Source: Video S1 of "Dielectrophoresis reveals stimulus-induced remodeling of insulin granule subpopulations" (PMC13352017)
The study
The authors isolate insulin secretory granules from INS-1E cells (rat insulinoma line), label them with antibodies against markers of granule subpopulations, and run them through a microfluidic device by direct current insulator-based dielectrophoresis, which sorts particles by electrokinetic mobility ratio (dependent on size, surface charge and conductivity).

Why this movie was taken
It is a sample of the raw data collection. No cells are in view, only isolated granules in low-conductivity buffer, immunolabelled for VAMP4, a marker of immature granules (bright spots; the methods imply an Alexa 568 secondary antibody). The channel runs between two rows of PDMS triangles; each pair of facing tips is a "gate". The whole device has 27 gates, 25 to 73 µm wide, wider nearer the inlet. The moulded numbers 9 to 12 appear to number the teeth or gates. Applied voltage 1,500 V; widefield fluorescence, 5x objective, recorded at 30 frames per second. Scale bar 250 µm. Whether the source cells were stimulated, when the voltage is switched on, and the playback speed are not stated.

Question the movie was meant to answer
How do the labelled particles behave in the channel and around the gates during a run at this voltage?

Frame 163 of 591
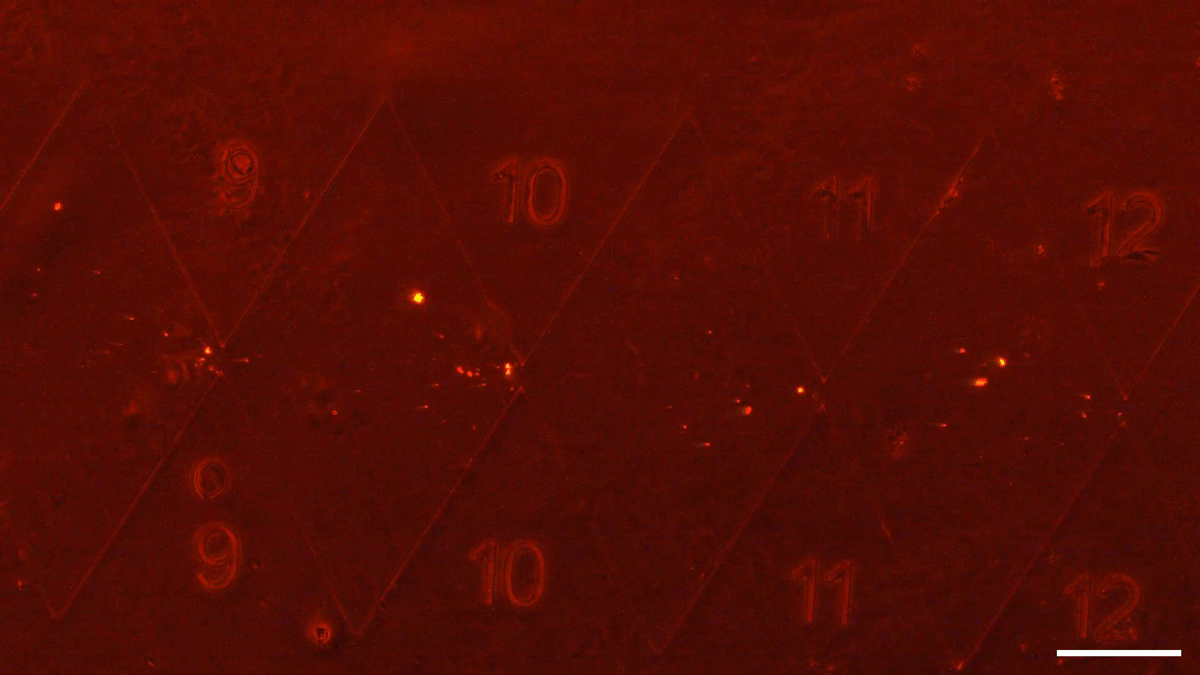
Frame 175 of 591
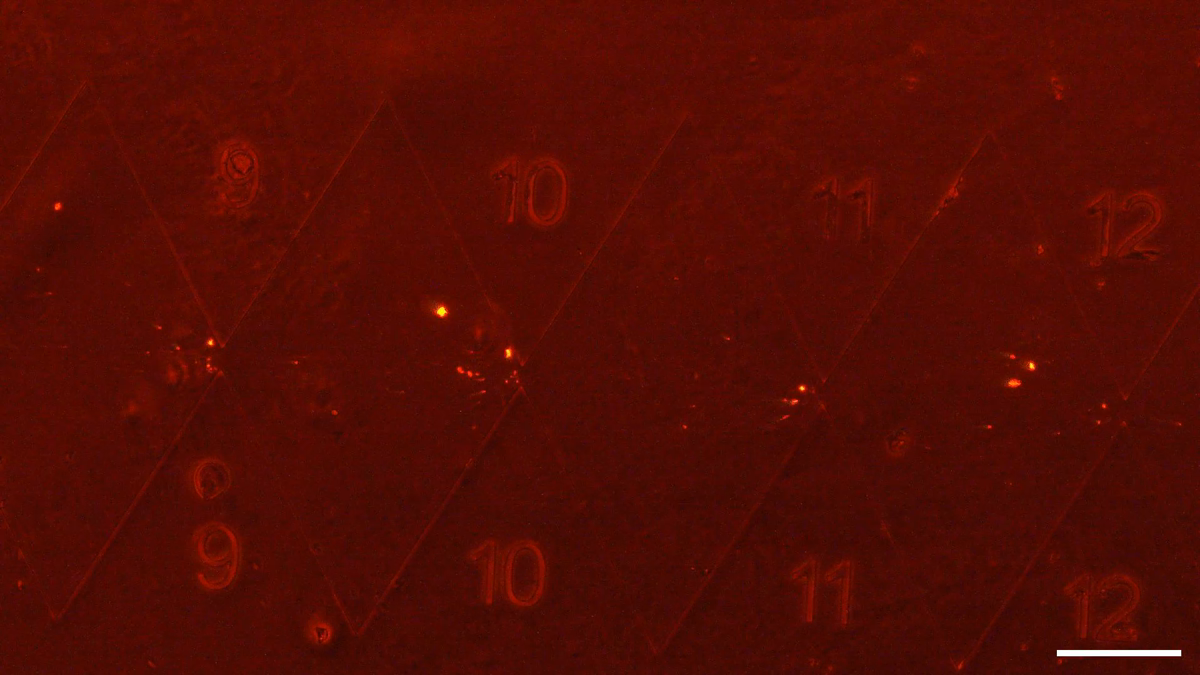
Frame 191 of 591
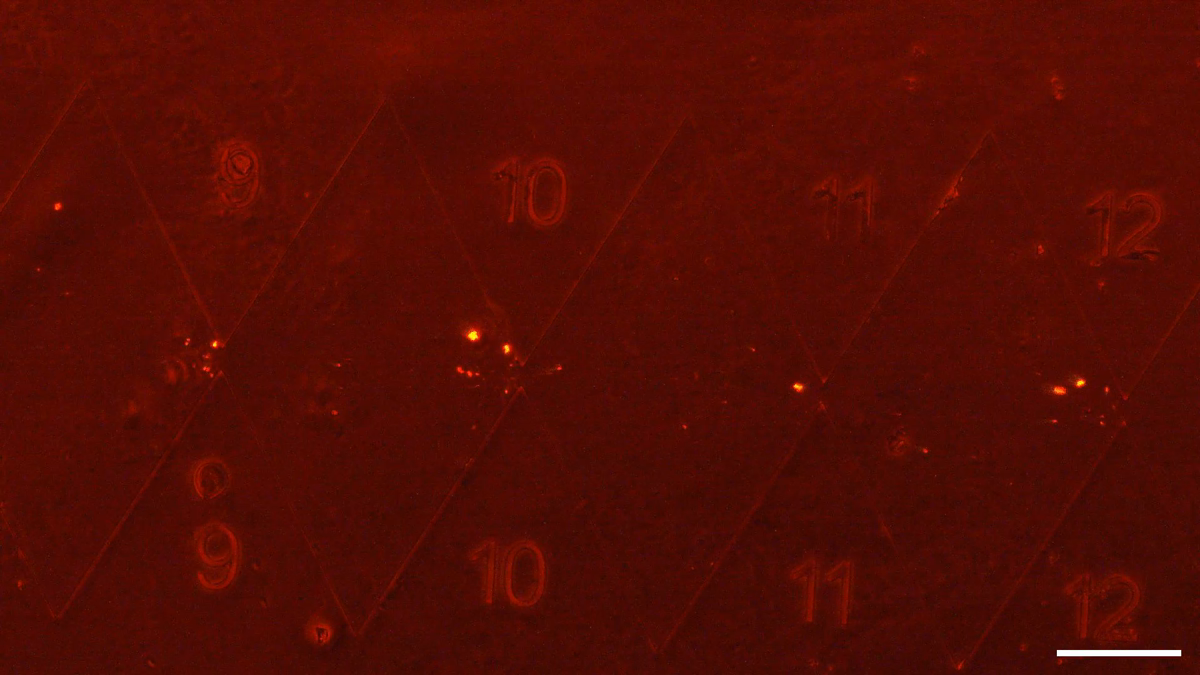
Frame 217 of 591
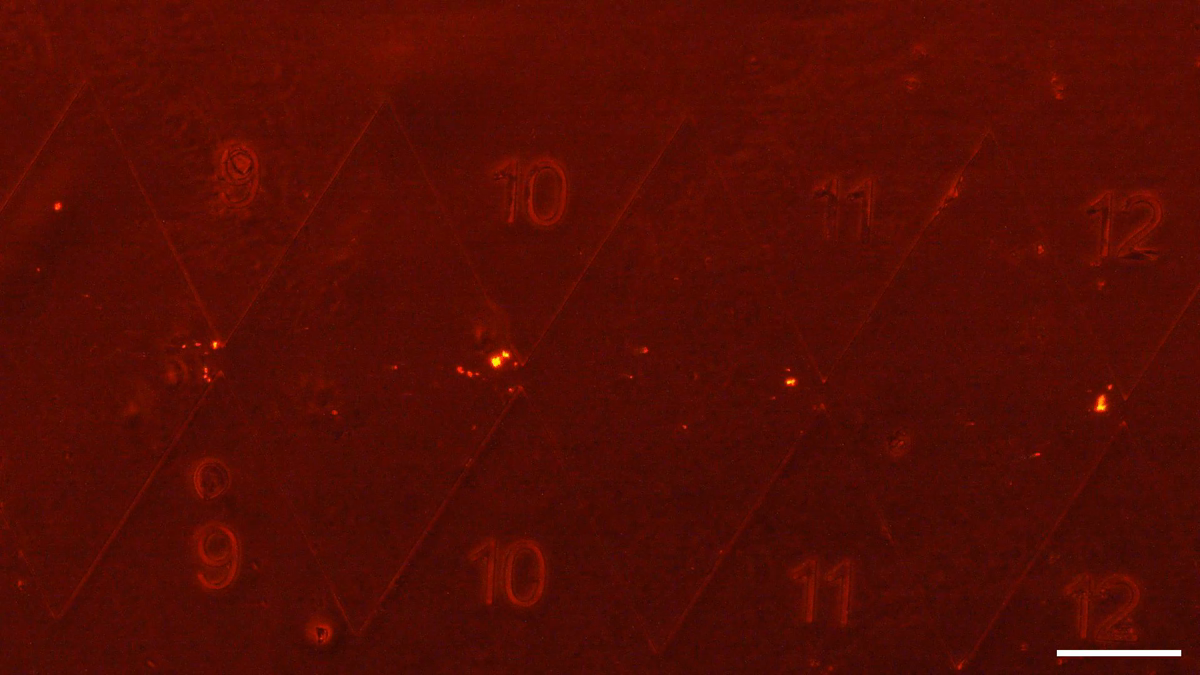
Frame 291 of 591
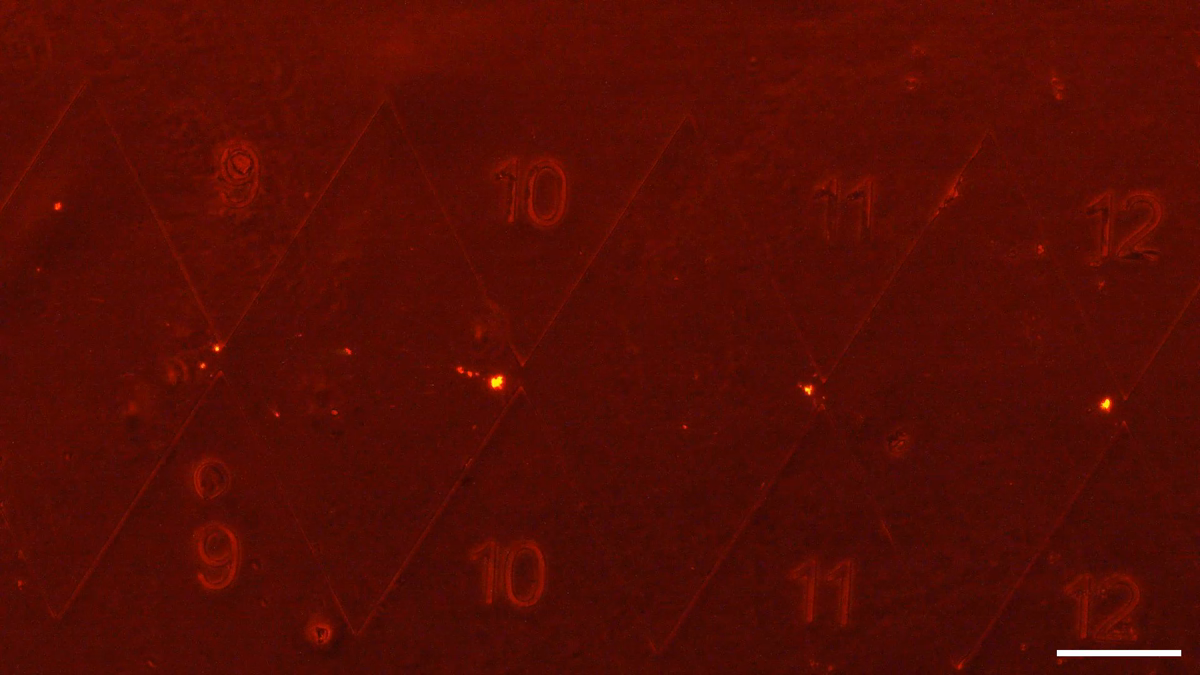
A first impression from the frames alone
VAMP4-labelled aggregates run past the holding line, then travel back upstream to an already held or following aggregate. Seen: at three gates a particle advances past or near the held position, stalls, then reverses and joins another spot. Established: motion at this scale is overdamped, so a particle cannot coast through a stable force balance and return by inertia. Inference: a fixed one-dimensional balance of drift and dielectrophoresis is not enough. The balance must vary across the channel, change in time, or be altered by the neighbour (distorted field, electroosmotic recirculation or interparticle attraction). The notes used the reversals only to exclude adhesion.

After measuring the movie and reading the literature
Trapped insulin granule clumps drift back and merge
In one movie, three clumps of labelled insulin granules overshot at a microfluidic gate, moved back 12-18 micrometres and merged with another clump, but backward motion was common at all four gates and a test did not show that it is steered by the neighbouring clump.

No test shows that a neighbouring clump causes the reversals. Across the channel, upstream runs head toward the nearest comparably bright neighbour in 10 of 20 cases, and toward a bright resident in 4 of 9. A comparison with and without a resident, a voltage log and tracers could not be had.

The three events themselves are real, 3 of 3. At gate 11 an aggregate passes under the resident, stops, returns about 12 µm upstream and merges by frame 187. At gate 12 the leading aggregate turns back about 18 µm while its follower is 60 µm behind; they merge near frame 205. At gate 10 an arriver hovers 35-40 µm from a large cluster, returns about 14 µm and joins. Drift and splicing are excluded.

Such motion is not special to these moments. In this movie 30 of 85 tracks have an upstream run of at least 6 µm, at 4 of 4 gates; the count is approximate. One particle at gate 12 went back and forth with no comparably bright neighbour within 70 px, though unlabelled ones may exist. One aggregate came close to the gate 10 cluster and escaped.

The holding point moves. By peak tracking, 3 of 3 held clusters wander, by up to 29 px (about 60 µm) across gate 10. Position correlations between gates are negative, while release moves all three together (r 1.00), so one shared voltage change is unlikely. Gates 10 and 12 are anticorrelated in x, which I cannot explain; a few step correlations are weakly positive.

The first reader's inference that a fixed one-dimensional balance is inadequate stands. Which addition is needed is undecided. My best reading, about 50%, is a two-dimensional trap that shifts in time, perhaps with short-range field-induced attraction at contact. A static two-dimensional field, about 27%, remains a serious rival. Attraction has one good example, the gate 11 pair that swings end to end while the resident recoils, and one against, the gate 12 doublet lying across the channel.

The ingredients are known: capture spreads from the tips inward in this device family, and pairs rotate and attract in model DC fields. The source paper plots averaged gate intensity (Figures 2-4, S2, S5-S8) and does not describe reversal or merging in what I read. Left as new is a description from one movie, one voltage and one marker.

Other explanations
1. Static 2D field with no time change: about 27%. For: neighbour test null; the gate 12 leader turns beside the upper tip with its follower 60 µm away. Against: 3 of 3 held clusters wander, though growth and rotation of clusters could contribute; two arrivals (gates 10, 11) cross the midline judged by eye, which only an asymmetric static field allows; the gate 12 leader does not cross it.
2. Long-range attraction by the neighbour as sole cause: about 7%. For: three merges. Against: null direction test, one escape, one reversal with no near bright neighbour, reversal at 60 µm separation.
3. Electroosmotic, concentration-polarization or heating vortices as main cause: about 9%. For: reported at constrictions in AC fields. Against: no closed loop identified; no tracer.
4. Common voltage change: about 4%. Against: negative cross-gate position correlations, release as positive control; passers continue at gates 10 and 11; mid-chamber median steps stay 2-4 px/frame in frames 176-217. Not clean: three of the twelve correlations are weakly positive or near it in step form (gate 10-11 x +0.21, 10-12 y +0.21), a check is whole-pixel, and steps rise to 4-5 px/frame later with few particles. The negative 10-12 x correlation (step r -0.60, shift p below 0.01, one of 12 tests) is unexplained and could mean weak coupling of gates.
5. Other or combined: about 3%. Artefact of drift, splice or tracking for the three events: under 1%.

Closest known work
Nearest: PMC13208963 (opened in passages), same family of sawtooth gradient device. Same: capture starts near the tips and extends to the centre; identical particles may pass or be held. Differs: no reversal or merging in the passages read.
PMC12113738 (opened in passages): simulated particle pairs in DC field rotate, attract and align. Differs: simulation, uniform field, positive dielectrophoresis.
PMC6187656 (opened in passages): pearl chains tumble under dielectrophoresis with flow. Differs: AC electrodes, beads.
PMC12138874 (opened in passages): off-dielectrophoretic trapping by vortices and wall repulsion. Differs: AC.
PMC11349295 (opened in passages): same insulin vesicle method; keyword search found no reversal.
PMC8581963: abstract only. PMC13352017: source paper.
Left as new: only that upstream returns and merging are visible in insulin granule runs, in one movie.

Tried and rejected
Duplicated frames, stage drift, brightness shifts: none that matter. Common voltage wobble: not supported; positive controls are release (r 1.00) and switch-on near frame 118 (0-1 to 2-3 px/frame); small changes could be missed. Neighbour steering: null. Obligatory capture by a resident: rejected by one escape. A check used box centroids, which other spots can pull, so peak tracking in a check replaced it. First crops were too low; the gate 9 kymograph in a check used wrong rows and was discarded. No field model: depth, aggregate sizes and local field unknown.

